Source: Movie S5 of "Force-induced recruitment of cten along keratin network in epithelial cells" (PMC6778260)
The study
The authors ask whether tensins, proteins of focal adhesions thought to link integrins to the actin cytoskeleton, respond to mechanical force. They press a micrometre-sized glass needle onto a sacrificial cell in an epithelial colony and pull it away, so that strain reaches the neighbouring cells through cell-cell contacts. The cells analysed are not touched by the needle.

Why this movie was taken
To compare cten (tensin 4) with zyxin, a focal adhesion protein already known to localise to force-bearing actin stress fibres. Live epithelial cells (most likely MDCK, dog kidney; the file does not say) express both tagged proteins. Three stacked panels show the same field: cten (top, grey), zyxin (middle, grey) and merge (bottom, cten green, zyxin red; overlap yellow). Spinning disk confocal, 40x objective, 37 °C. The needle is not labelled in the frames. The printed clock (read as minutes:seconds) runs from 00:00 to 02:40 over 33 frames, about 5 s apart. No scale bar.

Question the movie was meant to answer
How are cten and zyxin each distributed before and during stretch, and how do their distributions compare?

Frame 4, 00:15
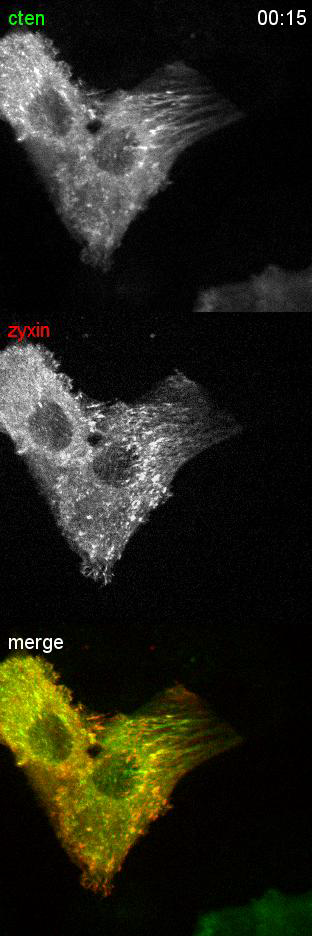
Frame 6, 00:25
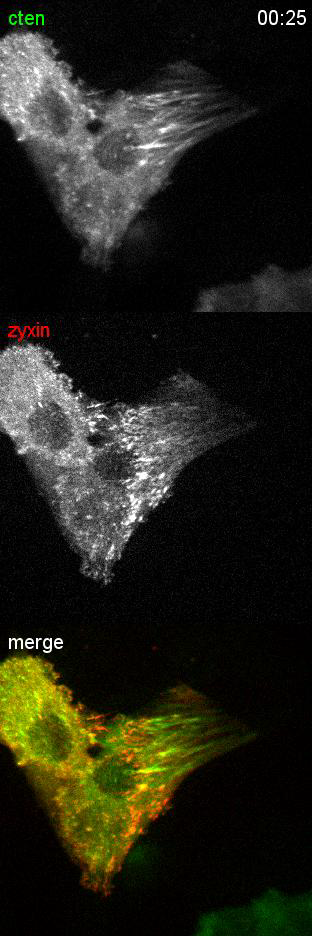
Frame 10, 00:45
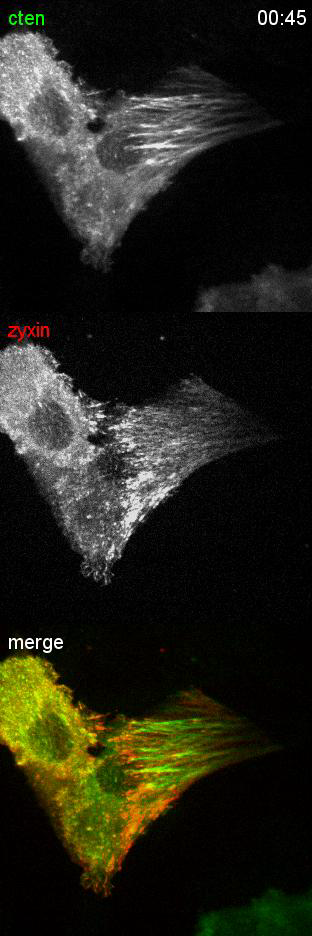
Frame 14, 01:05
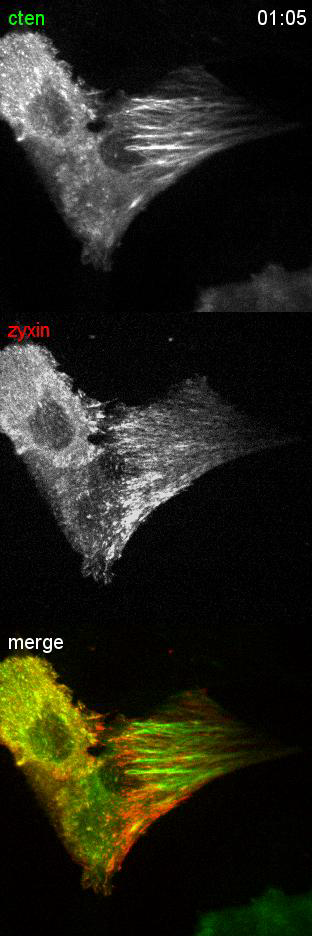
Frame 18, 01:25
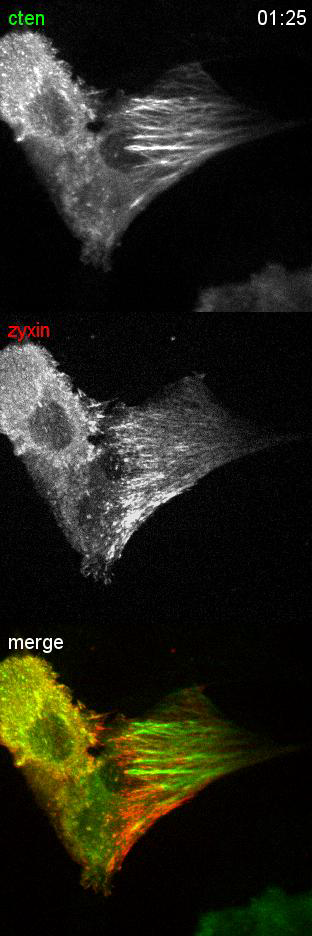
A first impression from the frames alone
Two proteins recruited by the same pull sort into different territories within one cell. Seen: at 00:15 both mark the sheet with considerable overlap. By 00:25 to 01:05 cten dominates long central lines, and zyxin dominates short streaks at the flank and sheet base. The pattern holds through the near-static plateau, so motion between channel exposures cannot explain it. Known: zyxin LIM domains bind tensed actin, and cten lacks the actin-binding region of larger tensins. Inference: they use different filaments (keratin versus actin), or different sites or strain thresholds on the same actin.

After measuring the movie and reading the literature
Same pull, two proteins, mostly different fibres
In the one cell filmed, pulling lights up cten and zyxin on overlapping lines that then separate in the middle of the cell, cten on long lines that the source paper identifies as keratin in other cells, and zyxin on short streaks at the flank, where the two still overlap.

The test that would settle this, cten and zyxin imaged with keratin and actin in one cell, does not exist here. What follows rests on one stretched cell carrying both labels (1 of 1), with one unstretched neighbour as control.

A pulled epithelial cell carries load through more than one filament system. Do cten and zyxin choose the same one? Before and just after the pull their textures in the sheet agree (r 0.65-0.69). As the sheet lengthens, agreement falls to 0.35 at 01:05 and 0.25 at 02:00, and overlap of the brightest structures from 0.54 to 0.24. The neighbour stays at 0.71-0.77, which argues against bleaching or misregistration. On the plateau noise and small shifts do not explain the separation. In the moving frames 4-10 correction is unreliable, so the early timing is less certain.

'Territories' is too strong. Flank and base become zyxin-rich, but the two proteins still coincide in the flank, and the sheet as a whole is about neutral in ratio. Even centrally, zyxin is 1.3-1.4 times brighter on cten lines.

The best explanation is the authors' own. On the pulled side of one cell each, with the same margins, cten matches keratin 18 better toward the interior (0.67-0.73 rising to 0.74-0.83) and F-actin worse (0.44-0.49 falling to 0.15-0.23). Cten lines also form in cytochalasin. Fast, temporary zyxin at strained stress fibres is known. Whole-cell comparisons point the same way less clearly. Filament identity in this cell, zyxin's actin partner, optical height and cause are untested.

The source paper cites this movie, states that cten is not confined to zyxin-positive fibres, and plots zyxin (n = 26) below keratin 18 (n = 24) on cten fibres, P = .002. The central point is published. The time course and spatial map are not in its text or two figures.

One leftover remains. Zyxin contrast at the sheet base doubles within three frames; relative to the neighbour it falls from 2.68 to 1.53 after the tip retracts, while cten climbs for about 80 s and stays near 3. A 5% texture step in both channels of the neighbour at the same frame, and probable intensity normalisation, counsel caution. Ten searches were not needed to find a separate paper comparing the pair; in six I found none. Several cells, imaged through stretch and release, would be needed.

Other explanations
1) Same actin, different sites or strain thresholds: about 7%. For: flank overlap, residual central zyxin on cten lines, cten-F-tractin overlap at the cell edge. Against: weak central F-actin match, cytochalasin-resistant lines. 
2) Different heights seen in one confocal plane: not testable without z stacks; about 25% as a partial contributor, compatible with the keratin reading. 
3) Exposure delay: could lower agreement in fast frames 4-10; rejected for the plateau. 
4) Bleaching, saturation, green-to-red bleed, registration: under 3% as the whole cause; neighbour steady. 
5) Merge gain: affects colour, not correlation or ratio change relative to the neighbour. 
6) Tag or overexpression effect on zyxin: not testable, no tag swap. For cten, both GFP and tomato fusions form lines in the paper's movies.

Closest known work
Nearest: PMC6778260 (source, opened in full): same movie, same central conclusion (cten not confined to zyxin fibres; keratin is the better match). Left as new: only the time course and place of separation in one cell. PMC3749209 (passages opened): zyxin accumulates within seconds at strained stress-fibre sites and dissipates as they are repaired; same kind of fast zyxin streak, but fibroblasts and no cten or keratin. PMC12383349 and PMC10305691 (reviews, passages opened): restate cten on keratin under force; the passages returned contain no zyxin comparison. PMC11118565 and PMC11009394 (not opened, abstract openings only): zyxin on tensed actin; zyxin moving from adhesions to actin in stretched podocytes.

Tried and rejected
Channel shifts and cross-frame lags: do not restore plateau overlap. Noise correction in moving frames: invalid (values above 1 at frame 4). Whole-sheet cten dominance: rejected. Complete exclusion in the flank: rejected. My first S4/S7 comparison used unequal margins; replaced by matched margins. S7 prestretch in the matched region is too small or noisy to use as baseline (r 0.27, n 980), and S4 does not fall clearly with stretch at 5 px (0.50 to 0.44-0.49).

